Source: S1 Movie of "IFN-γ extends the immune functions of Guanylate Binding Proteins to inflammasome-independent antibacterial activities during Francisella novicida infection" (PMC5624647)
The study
The authors infect mouse bone marrow-derived macrophages with F. novicida, a bacterium that replicates in the host cytosol, and test how GBPs (interferon-inducible GTPases) and inflammasome components affect the fate of the host cell and the bacteria.

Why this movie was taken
To follow single cells over time without IFN-γ priming ("Untreated cells" means unprimed; all are infected, MOI 1). Columns, left to right: WT; Gbpchr3-KO (lacking the chromosome 3 GBPs); Casp1-/- (lacking both caspase-1 and caspase-11); Asc-/- (lacking the inflammasome adaptor ASC). Top row: bright-field; bottom row: wheat germ agglutinin (WGA, cyan), which binds cell membrane glycoproteins and whose intensity the authors use to assess cell retraction. Red in both rows is propidium iodide, which enters cells whose plasma membrane has become permeable. One image every 30 min, from 3 h to 23 h post-infection; 40 frames, with the frame number in red in the panel corners. Scale bar 50 µm.

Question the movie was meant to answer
In each genotype, do infected cells take up propidium iodide, when, and how do their shape and WGA staining change?

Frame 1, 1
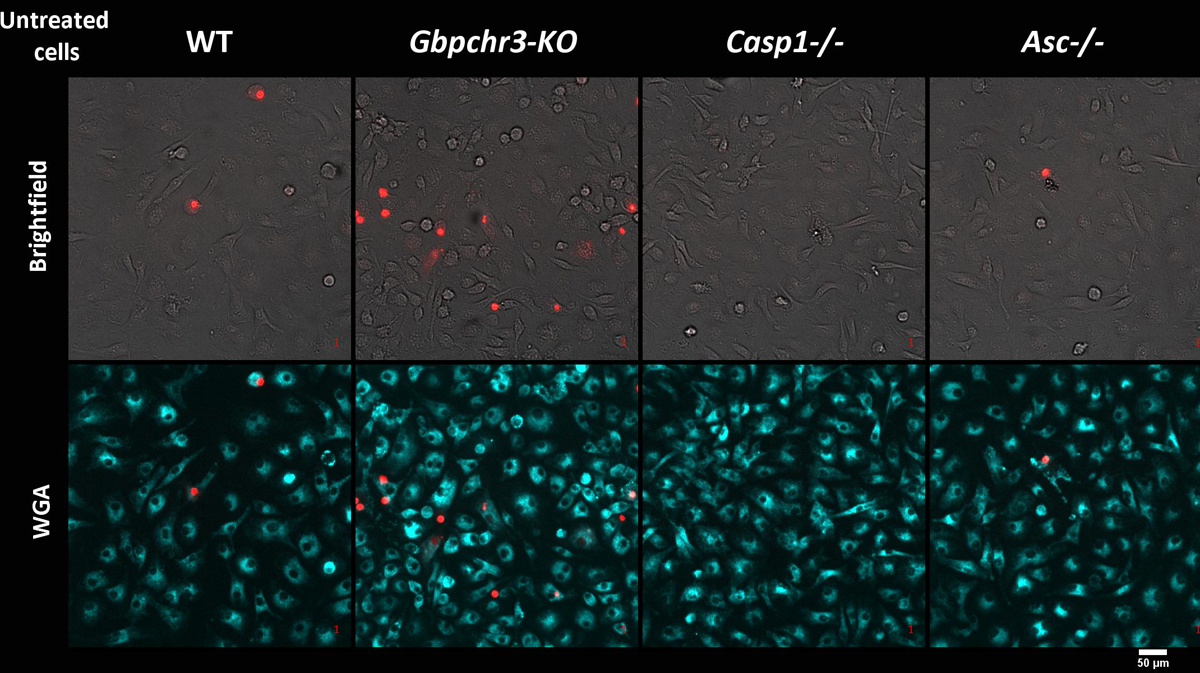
These macrophages are large, spread phagocytes that take up *F. novicida*, which is known to escape the phagosome and replicate in the cytosol. In other work, GBPs, induced by IFN-γ or by the cell's own type I interferon, attack cytosolic bacteria and help expose their DNA to the sensor AIM2. AIM2 recruits ASC, which activates caspase-1; cleaved gasdermin D then perforates the plasma membrane, causing pyroptosis. ASC can also engage caspase-8, leaving an apoptotic route when caspase-1 is missing. The knockouts interrupt this chain at different steps, and without priming each cell must build up its GBPs during infection.

At 3 h, most macrophages in all four genotypes are still intact: they are flat or elongated, exclude propidium iodide, and carry WGA staining around an unstained nucleus, with no general retraction. The few permeable cells have compact, propidium-filled nuclei: two in WT, one in *Asc-/-*, none evident in *Casp1-/-*, and roughly ten in *Gbpchr3-KO*. That last culture also looks denser, with more rounded cells, so its early deaths are probably largely a starting background rather than an effect of losing GBPs. The bacteria are unlabelled, so infected cells cannot be told from uninfected neighbours; later propidium uptake should be judged against these baselines.

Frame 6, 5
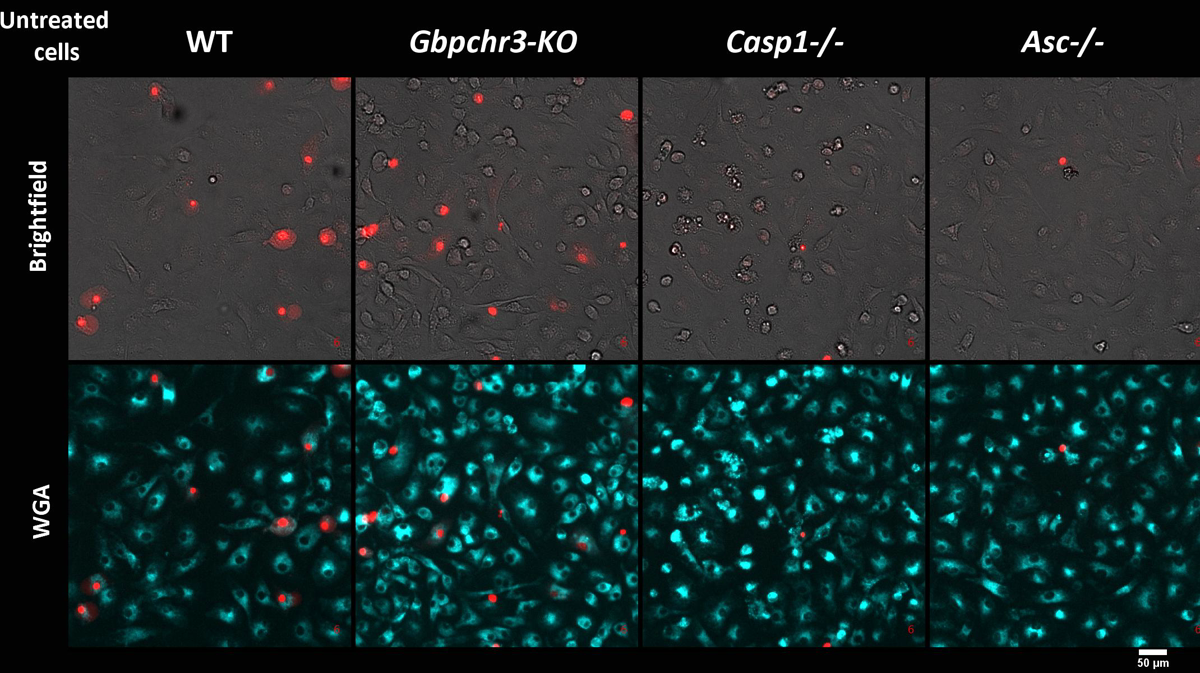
Between 3 and about 5.5 h, WT and *Casp1-/-* macrophages begin dying in different ways. WT cells become permeable: propidium-positive cells rise from two to about ten, mostly in the last hour. Several have a bright nucleus inside a broad, swollen, propidium-stained body without strong WGA brightening, as expected of pyroptosis, probably through gasdermin D pores.

*Casp1-/-* cells instead round up, retract and break into clusters of blebs, first a few and then many across the culture. Their WGA signal intensifies as membrane is packed into a smaller area, yet nearly all still exclude propidium. This looks like apoptosis, probably driven by caspase-8 on AIM2–ASC complexes that cannot use caspase-1. *Asc-/-* cells stay spread, with one permeable cell as before, which fits both deaths requiring ASC.

*Gbpchr3-KO* cells add only a few permeable nuclei to their high baseline and show no widespread blebbing. Self-induced GBPs may therefore already matter, though that background limits the comparison.

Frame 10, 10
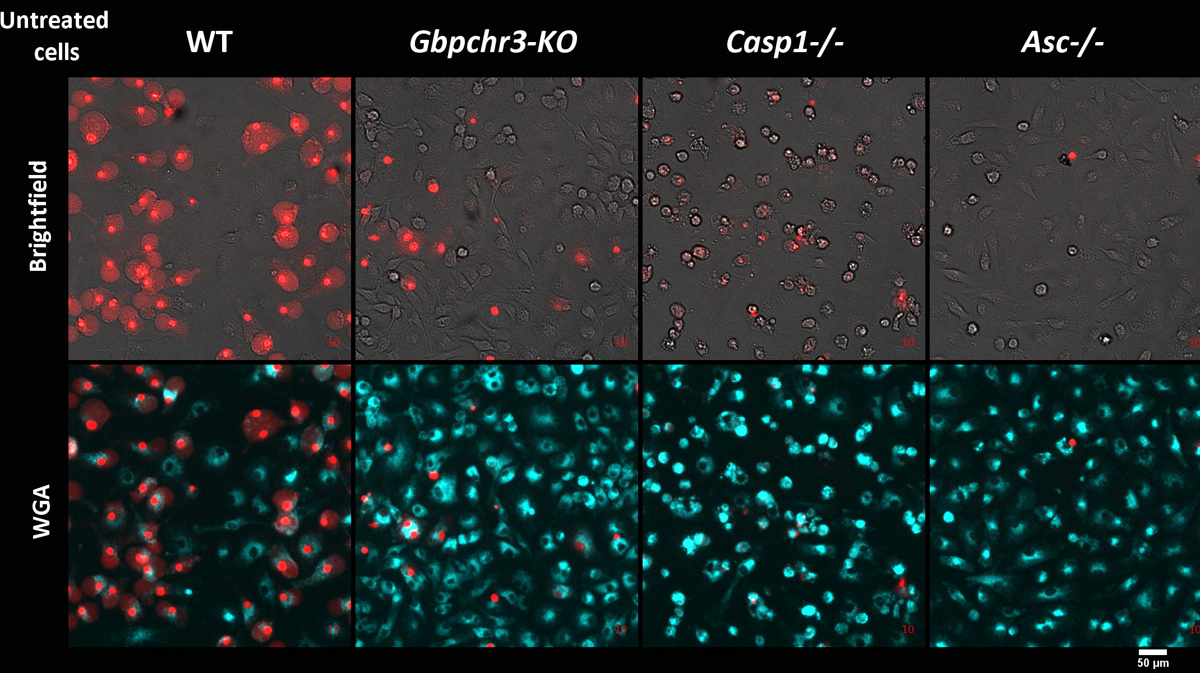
WT macrophages now die in a wave of pyroptosis: about ten permeable cells at 5.5 h become roughly 50-60 by 7.5 h, mostly between 6 and 7 h, after which few are added. The burst probably reflects many infected cells building up their own interferon-induced GBPs and reaching AIM2 activation at similar times. Each dying cell balloons within a frame or two, its nucleus bright and its swollen body diffusely stained, then stays in place without fragmenting; WGA stays dim in most. Some neighbours still exclude propidium, perhaps because they are uninfected.

*Casp1-/-* cells continue the apoptosis-like route: more round up, bleb and concentrate WGA. Many now carry faint, speckled propidium, but few have bright nuclei, suggesting slow secondary leakage rather than abrupt pore formation.

*Gbpchr3-KO* cells mostly stay spread; a small group has newly become permeable, some swollen, so pyroptosis may be delayed rather than abolished. *Asc-/-* cells still show essentially one permeable cell, though a few more have rounded up.

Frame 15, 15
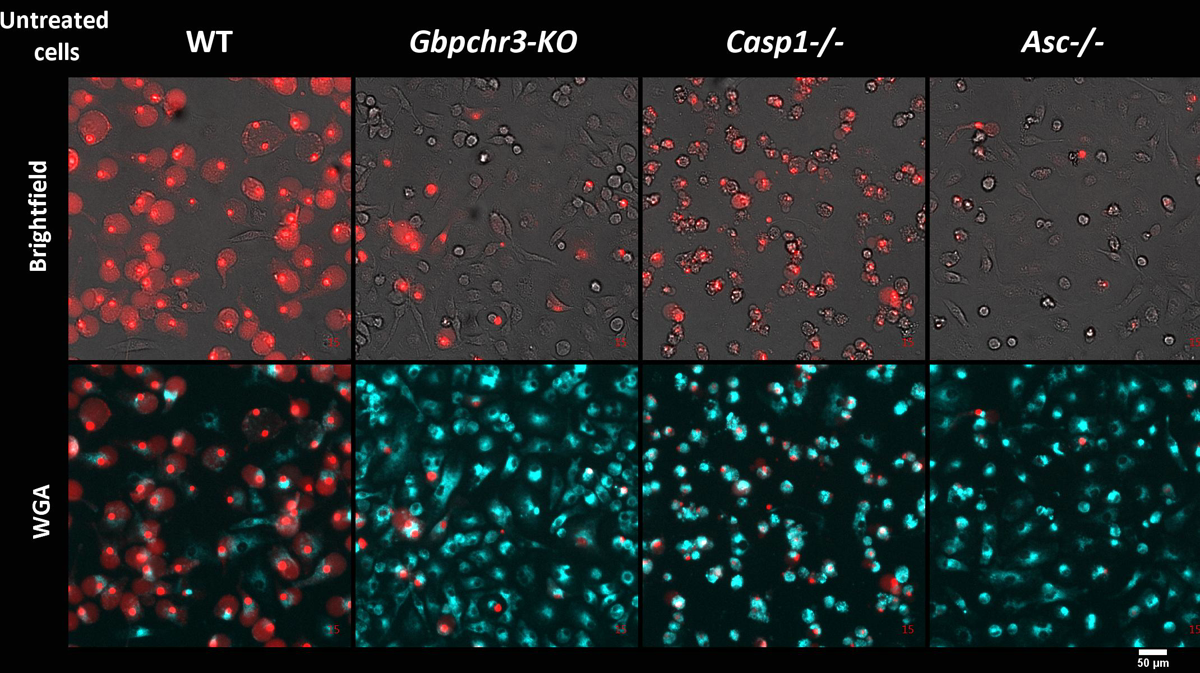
Between 7.5 and 10 h, *Casp1-/-* macrophages move from apoptosis into secondary necrosis. Cells that had already rounded and blebbed progressively take up propidium, most clearly from about 8.5 h. The dye builds up within compact, fragmented bodies that keep strong WGA staining, so permeability follows retraction, the reverse of WT. A few also put out a swollen, propidium-filled balloon. Without caspase-1, the membrane probably fails because dead cells lose integrity unless engulfed, perhaps helped by gasdermin E, which in other inflammasome work on caspase-1/11-deficient macrophages is cut downstream of ASC and caspase-8 (PMC7200307).

The WT wave has a tail: a dozen or more additional cells become permeable, mostly before 9 h. Several were still spread and dye-excluding at 7.5 h and then ballooned, so many of those neighbours were late rather than spared; only a few intact cells remain. Earlier corpses stay in place.

*Gbpchr3-KO* cells go on dying singly, with a handful newly permeable while most stay intact, supporting slow, inefficient inflammasome activation. More *Asc-/-* cells round up or turn granular, and the first of these stain from about 8.5-9 h, reaching six to nine permeable cells by 10 h; one sends out a propidium-filled balloon. ASC loss therefore delays death without fully preventing it. Infection stress or an ASC-independent route could explain this.

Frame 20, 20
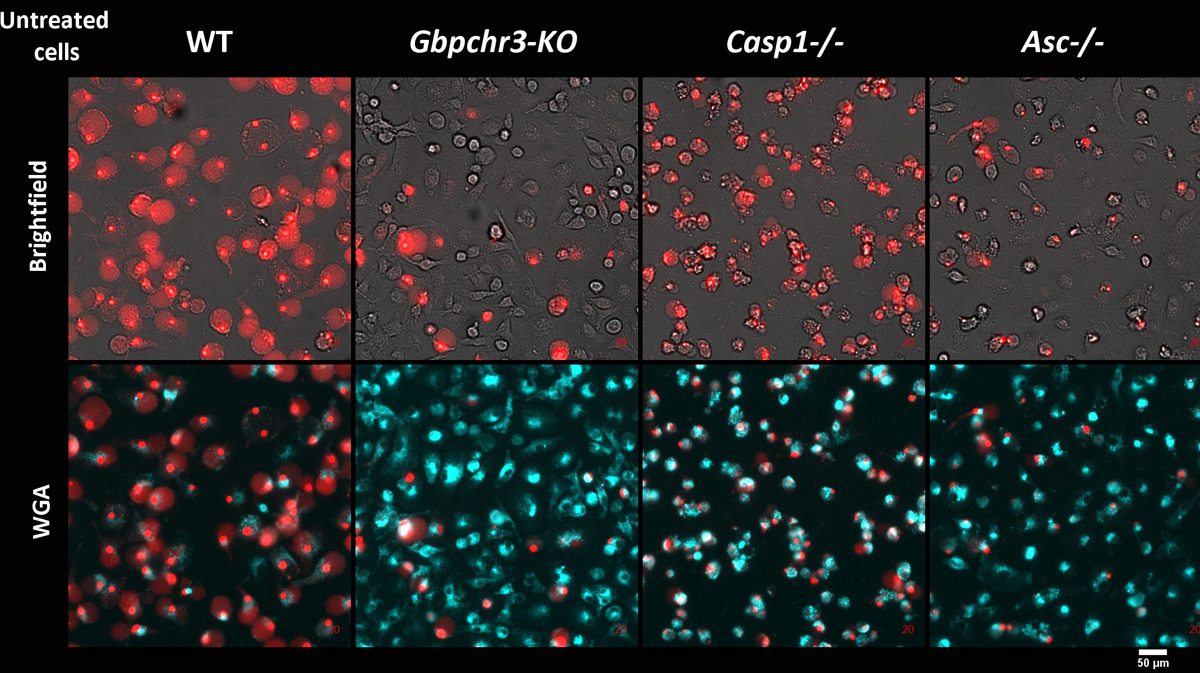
Death in *Asc-/-* macrophages is now accelerating. Between 10 and 12.5 h, permeable cells rise from a handful to about twenty, most clearly after 11 h. Many shrink or turn granular before taking up propidium, and most stay compact with concentrated WGA, although a minority put out a propidium-filled balloon beside the shrunken body. Because inflammasome recruitment of caspase-8 needs ASC in other work (PMC7408007), and AIM2 generally needs ASC to reach caspase-1, this late death is probably ASC-independent, perhaps apoptosis or metabolic collapse under bacterial growth; the balloons could be late leakage from dying cells.

*Casp1-/-* macrophages near completion of secondary necrosis: propidium intensifies in cells that had already fragmented, and most are now stained.

*Gbpchr3-KO* cells still die singly. A few, including two near one edge of the culture, round up and fill with propidium within a frame or so, while most remain spread or rounded but impermeable.

WT corpses persist. Among the few survivors, one rounds and then floods with dye, while another breaks into blebs with little dye uptake, so the late WT deaths are not uniformly pyroptotic in form.

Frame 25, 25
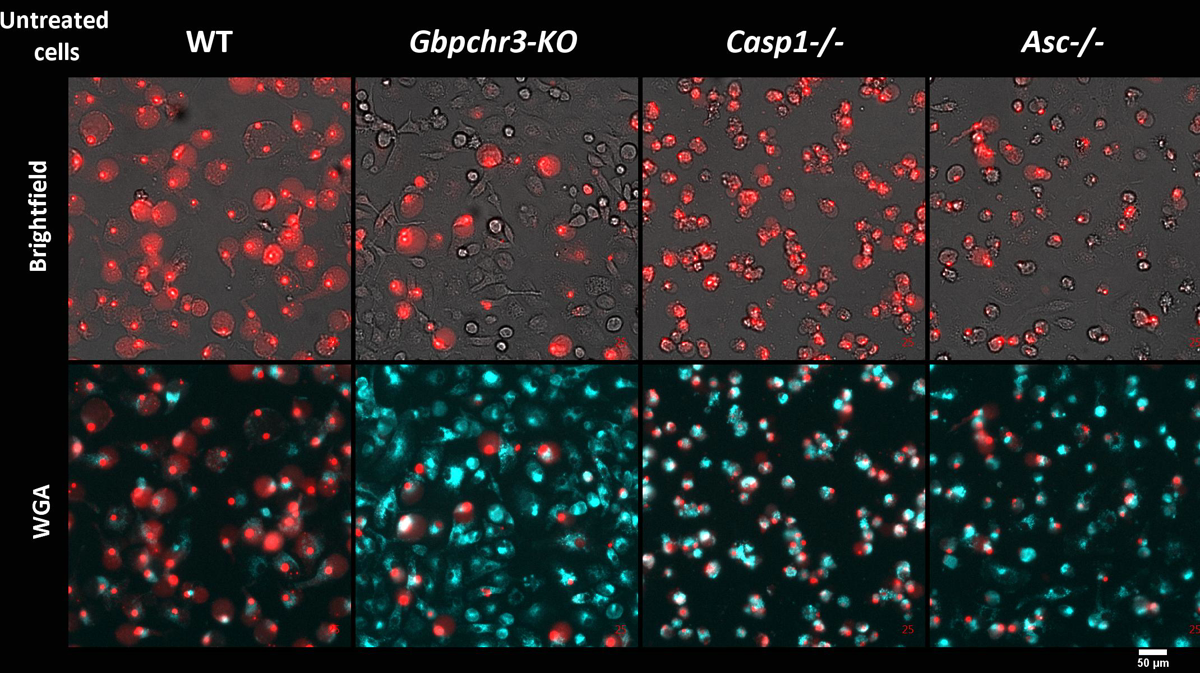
*Asc-/-* macrophages now carry most of the new death: permeable cells roughly double, from about twenty to about forty, between 12.5 and 15 h. Most are compact, granular cells that had retracted earlier, with only occasional balloons, which again argues for a slow, non-pyroptotic route that reaches much of the culture once it starts.

*Gbpchr3-KO* macrophages are still dying one at a time, but the pace begins to rise: about eight to ten become permeable, several of them around 13-14 h, and the form of these deaths supports delayed pyroptosis. A cell that excludes propidium in one frame is, within a frame or two, a balloon with a bright nucleus, diffuse staining and weak WGA, much like the WT cells at 6-7 h. AIM2 and caspase-1 are therefore probably still usable, and what is missing is efficient GBP-dependent exposure of bacterial DNA. Most neighbours stay spread and impermeable. One older swollen corpse shrinks to small remnants, perhaps by detachment or engulfment.

WT and *Casp1-/-* cultures add little because few intact cells remain. Diffuse propidium fades in many WT corpses while nuclei stay bright, probably as cytoplasmic RNA leaks or degrades, though bleaching could contribute.

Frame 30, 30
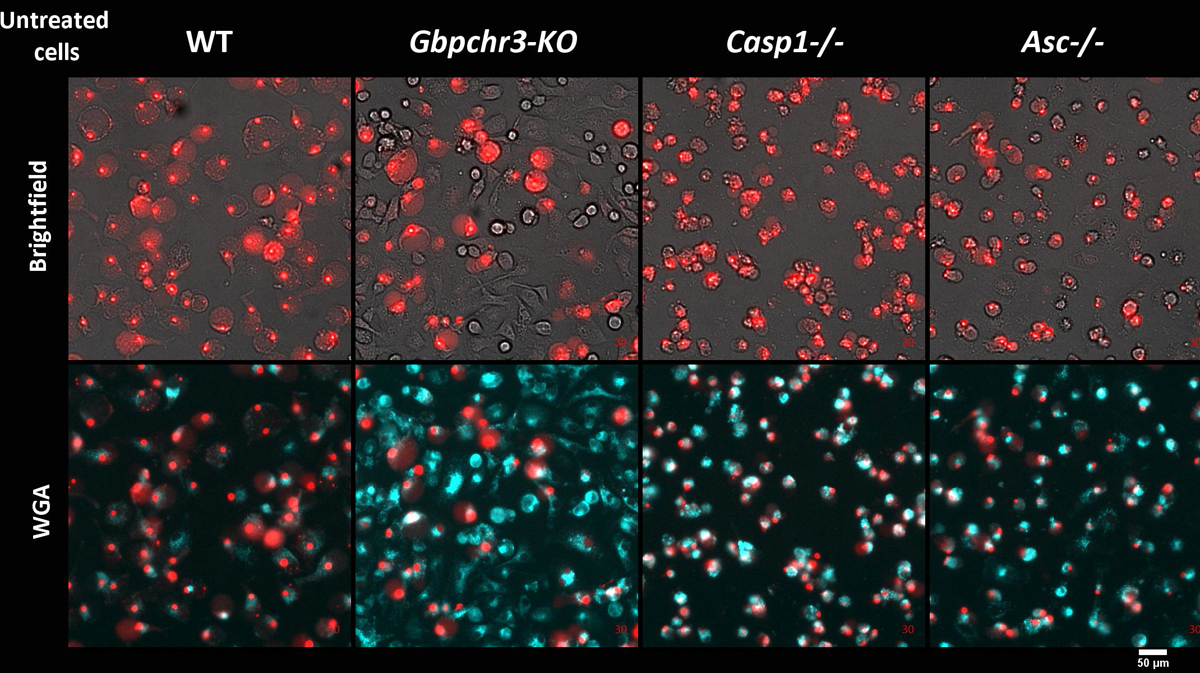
*Gbpchr3-KO* macrophages are dying faster: roughly a dozen to fifteen become permeable between 15 and 17.5 h, and they no longer all die the same way. One near the edge of the culture fills with propidium at about 15.5 h and swells into a large balloon with weak WGA over the next frame or two, again like delayed pyroptosis. Others die beside existing corpses, including a cluster that lights up from about 16.5 h. Around that cluster a few cells round up, turn granular and bleb while still excluding dye, the order expected of apoptosis, and some permeable cells keep dense WGA patches. Bacteria released by lysed neighbours may be infecting nearby cells, though chance crowding is possible.

Many *Gbpchr3-KO* cells remain spread, motile and impermeable. Some propidium-filled remains shift and change shape between frames, perhaps because these live macrophages pull on or engulf them.

*Asc-/-* cells continue to become permeable, about fifteen to twenty more and mostly compact, so most of the culture is being lost without a WT-like wave of ballooning. WT and *Casp1-/-* cultures hardly change, apart from further fading of diffuse propidium in WT corpses.

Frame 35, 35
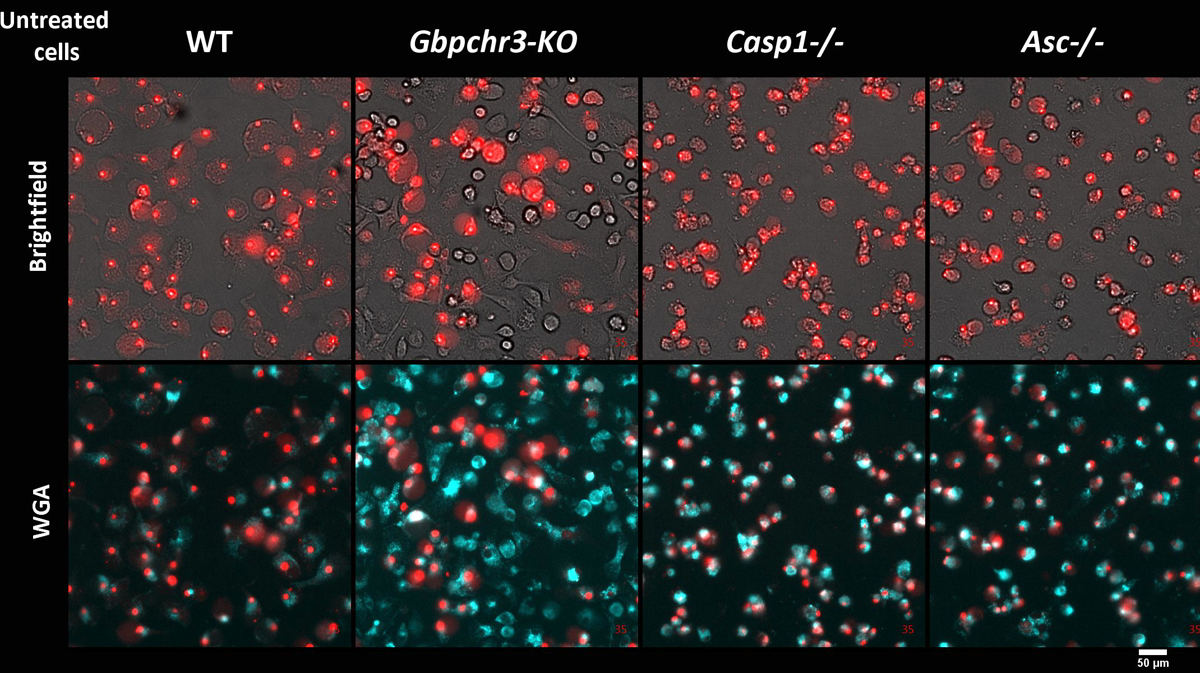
*Gbpchr3-KO* macrophages keep dying at about the same pace, with roughly a dozen more permeable cells between 17.5 and 20 h, and the mixture of routes becomes clearer. Some round up and fill with propidium quickly, and a few swell into pale balloons, as in delayed pyroptosis. Others bleb and turn granular first: in one crowded corner, cells that were fragmenting yet impermeable at 17.5 h are partly stained by 20 h, while other blebbed cells near the middle still largely exclude dye. This order resembles the apoptosis-like deaths in *Casp1-/-*. In other work, weak AIM2 activation can favour caspase-8 apoptosis over pyroptosis, so sparse DNA exposure without these GBPs may explain it; heavy bacterial growth is an alternative. New deaths still cluster beside corpses, consistent with local spread, yet many spread cells remain impermeable.

*Asc-/-* macrophages slow down, adding only a handful of permeable cells because few impermeable ones remain. WT and *Casp1-/-* cultures add almost no deaths; diffuse propidium keeps fading from WT corpses.

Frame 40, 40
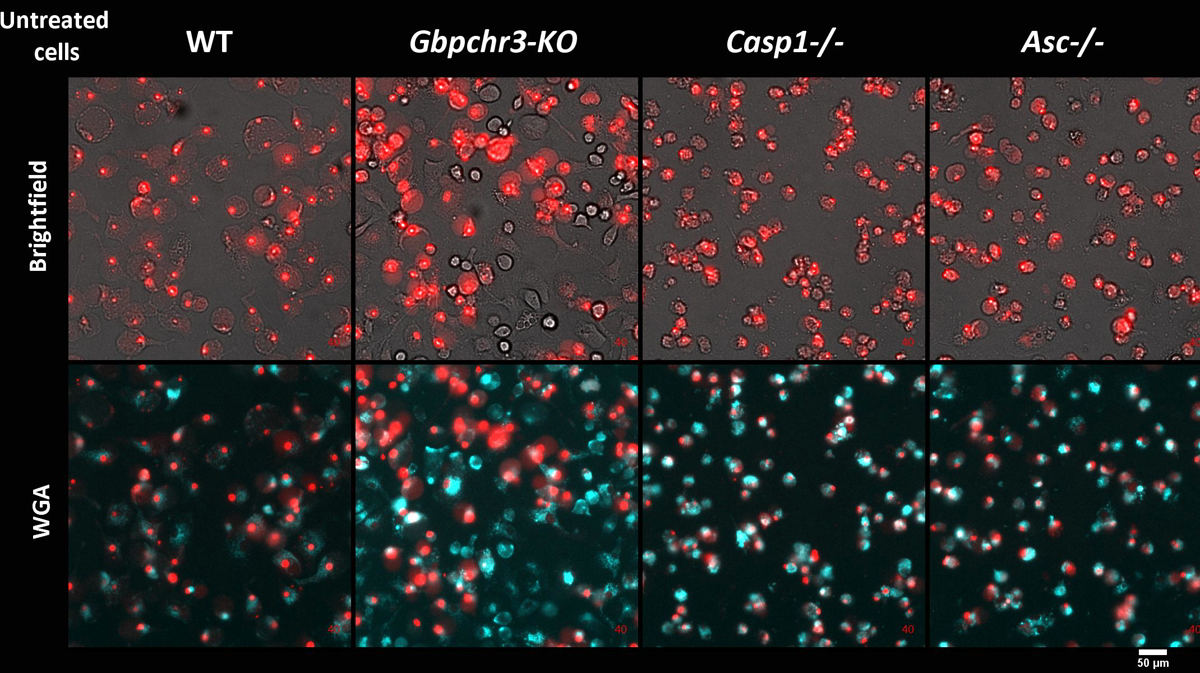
*Gbpchr3-KO* macrophages die fastest at the end, by a mixture of routes. About twenty more become permeable between 20 and 22.5 h, most of them after 21 h, mainly in the crowded corner, beside corpses along one side, and in a lower cluster. In the corner and beside the large balloons, rounded or blebbed cells gain propidium as compact, granular bodies, strengthening the case for apoptosis followed by secondary necrosis. One cell near the middle blebs from about 21 h and still excludes dye at 22.5 h, so blebbing can precede membrane failure by more than an hour. Another macrophage is packed with clear vacuoles around its nucleus, keeps thin WGA-stained cytoplasm between them and never stains; it is probably stressed but alive rather than blebbing. Spread, impermeable macrophages persist, perhaps uninfected or still failing to expose enough bacterial DNA to AIM2.

*Asc-/-* cells lose a few more of their impermeable members, still compact and WGA-bright. WT and *Casp1-/-* cultures are essentially at their endpoints.

Together, the cultures suggest that self-induced GBPs hasten inflammasome activation, caspase-1 determines rapid ballooning rather than blebbing, and ASC loss delays death without protecting most cells. The unequal starting density and unlabelled bacteria limit this comparison.

